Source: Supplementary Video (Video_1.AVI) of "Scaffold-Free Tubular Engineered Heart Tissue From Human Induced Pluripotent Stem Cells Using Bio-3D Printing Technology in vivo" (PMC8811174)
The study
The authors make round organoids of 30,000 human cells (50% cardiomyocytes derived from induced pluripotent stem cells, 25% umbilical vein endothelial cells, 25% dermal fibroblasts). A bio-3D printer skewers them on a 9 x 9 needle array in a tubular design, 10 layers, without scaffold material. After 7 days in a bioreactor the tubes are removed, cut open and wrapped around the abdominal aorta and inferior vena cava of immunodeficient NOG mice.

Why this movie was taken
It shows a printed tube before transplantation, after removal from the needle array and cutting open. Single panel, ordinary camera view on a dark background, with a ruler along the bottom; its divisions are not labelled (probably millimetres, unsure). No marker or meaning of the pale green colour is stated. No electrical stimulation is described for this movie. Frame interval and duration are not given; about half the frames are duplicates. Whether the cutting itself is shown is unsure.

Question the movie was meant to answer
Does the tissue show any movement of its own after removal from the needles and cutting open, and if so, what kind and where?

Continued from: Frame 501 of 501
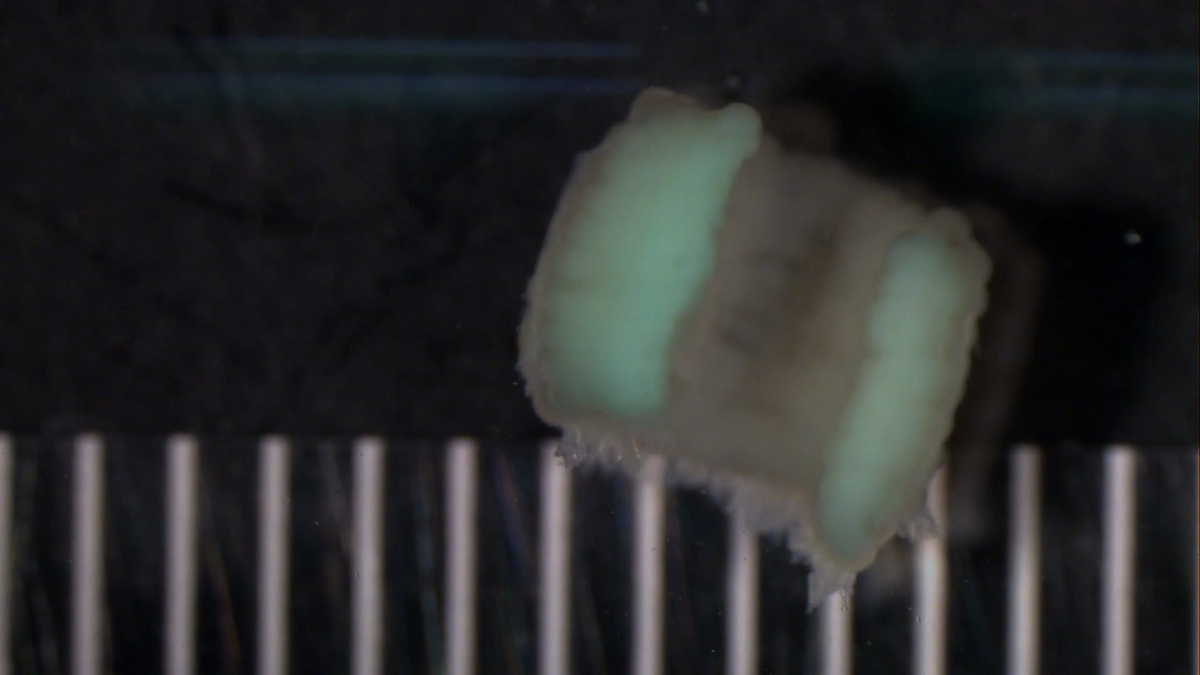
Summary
This is a tube of fused human organoids in which cardiomyocytes probably supply the force, while fibroblast-made matrix and cell contacts hold the wall together and transmit it. In other iPSC-derived cardiomyocytes, spontaneous action potentials trigger calcium release and contraction, and gap junctions spread excitation; this movie shows only the mechanical result. No time scale is given, so times are frame numbers. From 1 to 249 the outer face beats about 15 times, once per 16.4 frames, its width narrowing by about 2% (0.09 ruler division) and recovering. Frame 251 begins a new shot, with the tube already open. From 251 to 501 the two lips swing apart and close 14 times, about once per 17.8 frames, with the gap ranging from about 1.9 to 2.8 divisions. Opening is faster (about 7 frames) than closing (about 11), so opening is probably the contraction and closing the recoil. Neither shot shows fading.

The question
The movie answers clearly that the tissue moves by itself after removal from the needles and after opening. In both shots the motion is regular, repeated and reversible while the ruler stays still, and no stimulation is described, so spontaneous beating is the best explanation. Before 251 both scalloped sides move inward nearly together along the whole length, more at the smooth end. After 251 both lips move along most of their length, the broader one about twice as far and about two frames later. Contraction therefore involves much of the wall; the lag may be spreading excitation or only a mechanical difference. Whether the tube was already cut in the first shot is not shown, though narrowing fits an intact ring. Beats per minute, conduction and force remain unknown. If both shots play at 30 frames per second, the rates would be roughly 110 and 100 per minute. The slightly longer beat interval in the second shot cannot be blamed on cutting: similar printed tubes beat more slowly when cooler (PMC7265390), and the time between shots is unknown.

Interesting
First, the opened piece shifts its base. The lumen-floor pits creep about 0.03 division per beat, always the same way, and end about 0.4 division farther along the ruler. Lopsided beating may make the tissue crawl; flow could contribute. I am sure of the shift, less of its cause. Tracking pits and free particles, with beating reversibly blocked, would test this.

Second, the fast stroke narrows the first shape but widens the opened one, and moves the lips about nine times farther. In similar tubes troponin T lies at the outer surface (PMC6296519). An outer muscle layer would constrict a closed ring but bend a cut wall outward, turning slight shortening into large lip motion. I am moderately confident; viewing angle could differ. Filming one tube from its end before and after cutting, with calcium mapping and troponin staining, would test it.

Third, one end is ragged while the opposite end is smoother. The fringe is clear; loose matrix, incomplete fusion or needle-removal damage are guesses. Histology for collagen, cardiomyocytes and dead cells at both ends, before and after removal, would distinguish them.

